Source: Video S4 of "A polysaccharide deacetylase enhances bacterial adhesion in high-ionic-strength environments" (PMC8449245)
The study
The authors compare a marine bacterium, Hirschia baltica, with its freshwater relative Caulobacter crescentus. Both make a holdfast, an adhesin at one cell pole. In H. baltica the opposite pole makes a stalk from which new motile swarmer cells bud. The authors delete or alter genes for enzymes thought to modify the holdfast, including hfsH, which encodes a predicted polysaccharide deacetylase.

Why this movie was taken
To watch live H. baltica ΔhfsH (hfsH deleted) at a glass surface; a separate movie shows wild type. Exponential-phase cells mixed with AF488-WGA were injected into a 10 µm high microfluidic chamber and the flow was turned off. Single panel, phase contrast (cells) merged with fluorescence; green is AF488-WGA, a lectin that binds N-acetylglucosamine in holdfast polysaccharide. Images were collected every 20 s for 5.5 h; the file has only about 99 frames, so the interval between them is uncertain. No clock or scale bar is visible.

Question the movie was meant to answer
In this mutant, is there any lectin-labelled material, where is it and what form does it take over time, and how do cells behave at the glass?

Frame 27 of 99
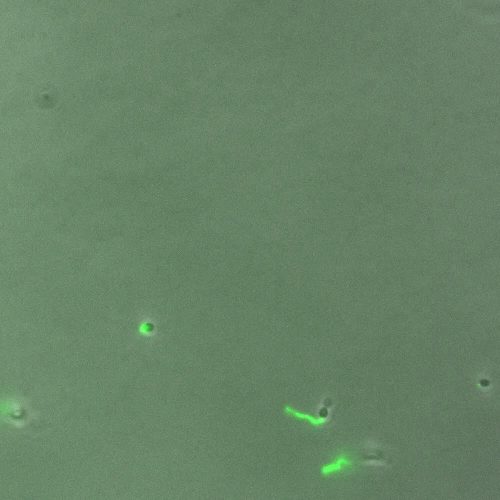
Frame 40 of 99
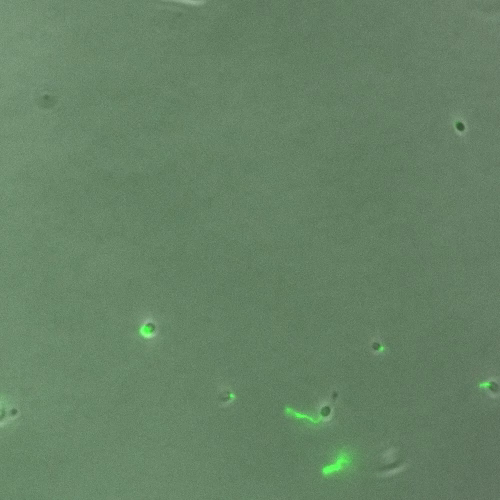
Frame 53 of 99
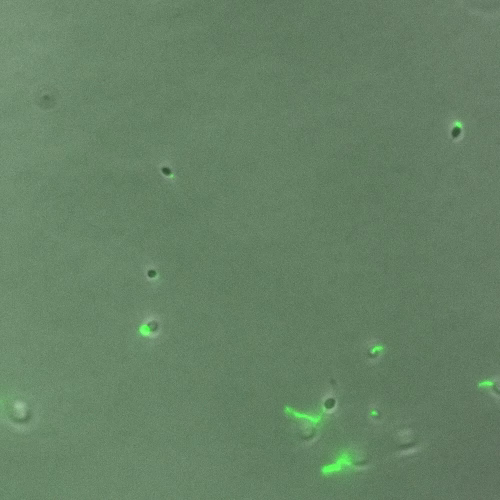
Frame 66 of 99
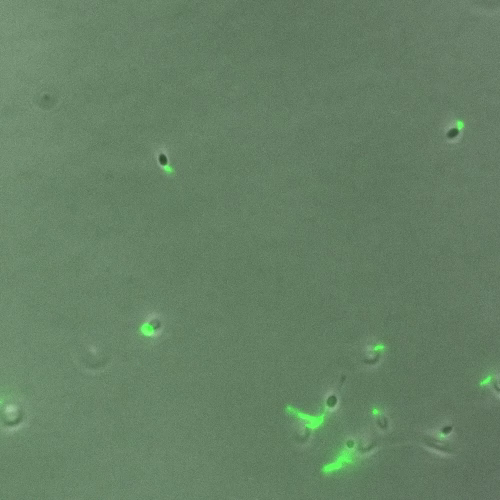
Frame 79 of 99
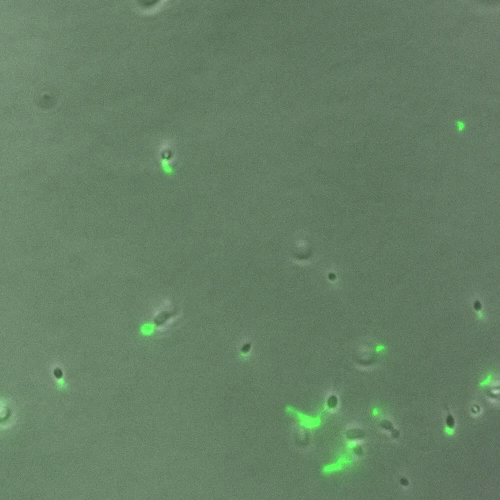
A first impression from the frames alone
A blurred body moves progressively outward from the thick strand and then disappears, as if on a lengthening, nearly unlabelled leash. Seen: across the contact sheets a blurred body starts beside the strand (frames 20 to 31), shifts slightly outward by frame 48, moves faster between about frames 51 and 73 until it is many cell lengths away, and is gone by frame 76. Faint line-like contrast lies between the strand and the body around frames 65 to 68, but I cannot establish that it is a tether. The notes described only swinging. Inference: poorly cohesive ΔhfsH polymer could be drawn or secreted into a very long thin leash that pays out faster with time and then fails. It could instead be a cell moving along the opposite glass, drift from residual flow, or several cells in succession.

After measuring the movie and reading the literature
Tethered mutant cell slowly recedes, then leaves
One mutant bacterium hovering above the glass moved away from its sticky strand over about 50 frames and then left abruptly; a faint unlabelled line joined it to the strand region for part of that time, but whether that line is stretched glue or a cell stalk is unknown.

What cannot be tested comes first: without depth, a stalk marker or a flow tracer, this movie cannot say what links the cell to the strand or what pulls it, and the line was not detectable in mid-gap just before the cell left.

The motion itself is real, in one cell. A kymograph gives one unbroken trace. Distance from the strand tip rises from 20 px at frame 24 to 113 px at frame 73, roughly 15 um by the Fig. 3B scale bar. It advances, pauses at about frames 36-48, then runs at 2.2-2.7 px/frame. Between 73 and 74 it jumps 32 px, more than three times any earlier radial step, and is gone at 75. Debris is still and another blurred body has no net drift, so stage drift is excluded and a uniform current is unlikely.

A faint dark line crosses the gap. Over the whole gap it exceeds empty background in nearly every frame from 58 to 73, but fringes from the defocused cells reach into its ends. In the middle third it holds in 6 of 12 frames, notably all five of 64-68, the frames the first reader named; it fails in 69-73 and is absent in 4 of 4 frames after departure. A connection in frames 64-68 is therefore likely; one that persists until it snaps is inference.

Its material is open. The polymer reading fits the weak holdfast and a neighbouring cell that moves out on a labelled, lengthening strand, but no lectin signal lies on the line. A phase-dark unlabelled line is also what this species' budding stalk looks like, in wild type on glass, in the mutant on agarose and in Figs 2 and 4. The second body at the strand tip grows steadily in signal from frame 42, as a bud might. I put polymer at about 40% and stalk at about 35%.

The paper reports thread-like fibres; Fig. 3B shows the body beside the strand and near the crop edge at 3 h, uncommented, then crops it out. The nearest opened result is the C. crescentus hfsK mutant dangling on elongating filaments that ruptured under flow. What remains new is a single cell in another species without pumped flow. A z-stack, a membrane dye to mark stalks, higher lectin exposure and full-rate frames would decide.

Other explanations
1. Several cells in succession: rejected; one unbroken trace. Under 3%.
2. Cell on the opposite glass: about 7%. Its recession at 1-2.5 px/frame argues against; no z-stack, so not excluded.
3. Untethered drift in residual flow: about 8%. Against: debris and left-edge body show no net drift, it paused for 12 frames, and clearly free cells appear in single frames only. For: the line is not established in frames 69-73, so it may already have been free or nearly free then. The left-edge body may itself be anchored, so it is a weak flow probe.
4. Stage drift, repeats, splicing: rejected.
5. Faint line is only a defocus fringe: about 30%. For: frame 70 outward equals inward; mid-gap signal absent in 69-73. Against: mid-gap signal in 64-68, curvature shared with both bodies, gone after departure.
6. Unlabelled budding stalk instead of polymer: live, about 35%.

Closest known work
PMC5362036 (Sprecher et al. 2017, opened): C. crescentus hfsK mutant holdfasts under flow 'elongated into extended filaments from which cells were dangling for some time before the connection ruptured', several recoiling; it also describes faint holdfast fibres from the hfsH mutant. Same: weak holdfast, cell on a lengthening filament, loss. Different: constant flow, labelled filament, recoil, other species and gene. Left as new: at most one H. baltica hfsH cell, with nominally no flow, receding slowly in two phases.
PMC8449245 (source, opened): thread-like fibres, and the start of this motion in Fig. 3B.
PMC4997318 (streamers deforming then failing in creeping flow) and PMC6650430 (stalked budding Hyphomonas): abstracts only.

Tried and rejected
Against the reading: middle-third line test negative in 5 of 5 frames 69-73; frame 70 fringe control no better inward than outward; in full-gap tests, frame 77 (cell gone) still gives z -2.6, close to frame 69 (-2.8). Null boxes were chosen object-free, which flatters the line. No lectin signal on the line. Smooth exponential acceleration fits worse than a break. Steps of the receding and strand-tip bodies are weakly negatively related (r=-0.36, p=0.06), not the shared motion a taut link might give. First tracks of the strand-tip body and centre blurred body failed; the first was redone, the second dropped. Body size as a depth measure was contaminated by a landing cell after frame 58. No recoil seen, but an unlabelled line could not show it.

